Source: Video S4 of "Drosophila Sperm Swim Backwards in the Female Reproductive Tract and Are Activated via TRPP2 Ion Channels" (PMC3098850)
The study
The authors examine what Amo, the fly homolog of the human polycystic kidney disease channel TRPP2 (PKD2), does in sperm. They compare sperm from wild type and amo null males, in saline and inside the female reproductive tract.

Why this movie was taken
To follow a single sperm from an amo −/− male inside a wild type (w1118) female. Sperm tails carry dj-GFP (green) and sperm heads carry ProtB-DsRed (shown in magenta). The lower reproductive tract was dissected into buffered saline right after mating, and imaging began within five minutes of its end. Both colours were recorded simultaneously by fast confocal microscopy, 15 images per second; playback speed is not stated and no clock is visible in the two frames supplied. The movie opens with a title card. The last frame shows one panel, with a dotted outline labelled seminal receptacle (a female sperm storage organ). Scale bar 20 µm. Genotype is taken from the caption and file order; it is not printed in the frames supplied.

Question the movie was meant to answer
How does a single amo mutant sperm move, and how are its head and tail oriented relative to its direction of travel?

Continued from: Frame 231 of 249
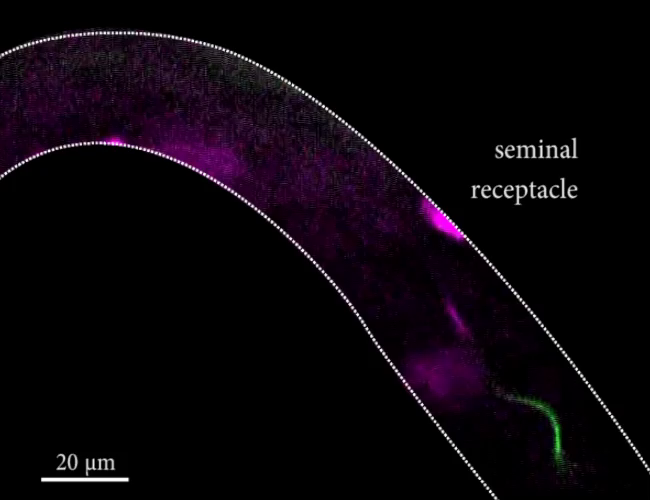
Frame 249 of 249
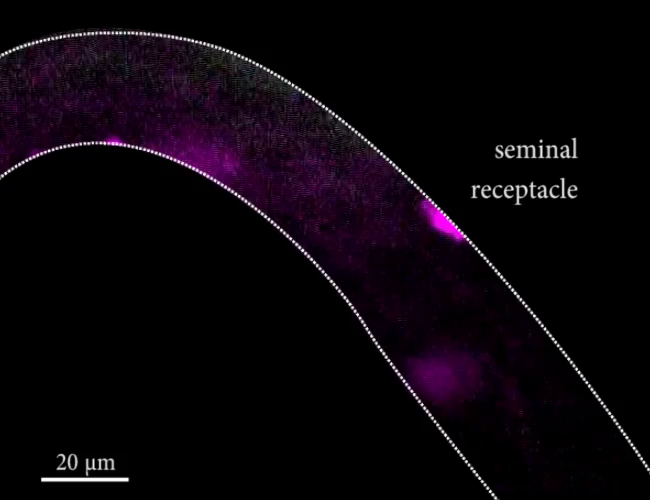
The amo null sperm completes its visible journey tail first. Its ProtB-DsRed head backs about another 15 µm in 0.6 s before it starts to fade, near 25 µm/s and about 124 µm in all, and a few micrometres more as it dims. The duct is not carrying it, as the wall patches stay fixed.

The tail just behind the head now shows its beat most plainly. Its dip and outward arch flip about 5 µm to the opposite curve, return, and flip again every three or four images. That is an apparent 4–5 Hz, or, since only 15 images are taken each second, possibly 10–11 Hz. Between flips the same curve recurs while the head closes on it, which would suit a wave pulling with little slip but does not fix its direction. The tail then straightens, and doubled crossing strands show it still swinging.

Both markers fade near where the tail had been vanishing, short of the field edge. The head is thus probably following its tail out of focus; bleaching is less likely, since the wall patches keep their brightness.

Amo is therefore not needed for tail-first direction or basic propulsion. The storage defect could lie in beat activation, which only a wild type comparison can test.

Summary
A Drosophila sperm moves by bending its nearly 2 mm tail, powered by dynein sliding axonemal microtubules. Here an amo null sperm lies inside the seminal receptacle, its ProtB-DsRed nucleus joined to a dj-GFP tail along the duct. Frames 1–91 are title cards, frame 121 is an annotated still, and motion begins after frame 161. By frame 163 the tail bends while the head moves less than 2 µm. From frame 165 the head backs toward its own tail: about 9 µm by frame 171, 26 µm by 177, 62 µm by 200 and 108 µm by 231, with only brief backward slips of about 1 µm as it tilts. It fades after frame 242, probably leaving focus, about 124 µm from its start. Fixed tissue patches show the duct is not carrying it. At the stated 15 images per second, one file frame spans about 55 ms, so the run lasts about 4.5 s and averages some 28 µm/s, with a burst near 50 µm/s around frames 172–181. Alternating bends and repeated bow reversals indicate active beating without Amo. Tip-to-head waves are the likely drive, but the beat probably outruns the imaging, so wave direction is inferred from travel.

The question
The amo mutant sperm swims tail first: its tail points in the direction of travel and its head trails. The movie answers this orientation question clearly for one cell. Frames 161, 171, 177, 200 and 231 show cumulative displacement of the head toward its tail while tissue patches stay fixed. The wild type sperm in the companion movie also moves tail first through the receptacle, so the orientation is not a mutant reversal. How the cell moves is only partly answered. Frames 163–177 show alternating bends and sideways head swings, and frames 231–241 show the tail behind the head flipping every three or four images. This is an apparent 4–5 Hz, or possibly 10–11 Hz, and the two readings imply opposite wave directions. Whether losing Amo lowers beat rate or speed is not answered: the single wild type cell averages roughly 40 µm/s, varying from about 15 to 60, which overlaps the mutant's range.

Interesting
1. The head's speed changes several-fold, from roughly 20 µm/s in the first half second to near 50 µm/s around frames 172–181, then about 20–35 µm/s. Thrust or grip on the surroundings may vary within one cell. Confidence in the change is good, its cause is unknown, and the wild type cell varies as much. Faster imaging of many cells of both genotypes would test whether beat rate or slip changes.

2. The head follows where its tail had lain, and some bends recur at one place in the duct (frames 174, 188, 233–239). The tail may thread a path with little slip, perhaps gripping wall or viscous fluid. Confidence is low to moderate, because a fixed route through focus and a beat faster than the imaging look similar. Volumetric imaging well above 30 images per second, with sparse tail marks, could distinguish them.

3. This mutant cell occupies a storage organ soon after mating, although the companion amo movie shows a receptacle without sperm and other work finds that amo males' sperm fail to reach storage (PMC7802972). Amo normally clusters at the tail tip (PMC7802972), the leading end here, so its loss may impair finding or entering the duct rather than swimming once inside. Its presence is certain if the labels are right; the interpretation is tentative, and its direction relative to the duct entrance is unknown. Timed counts and tracking at the entrance would test it.

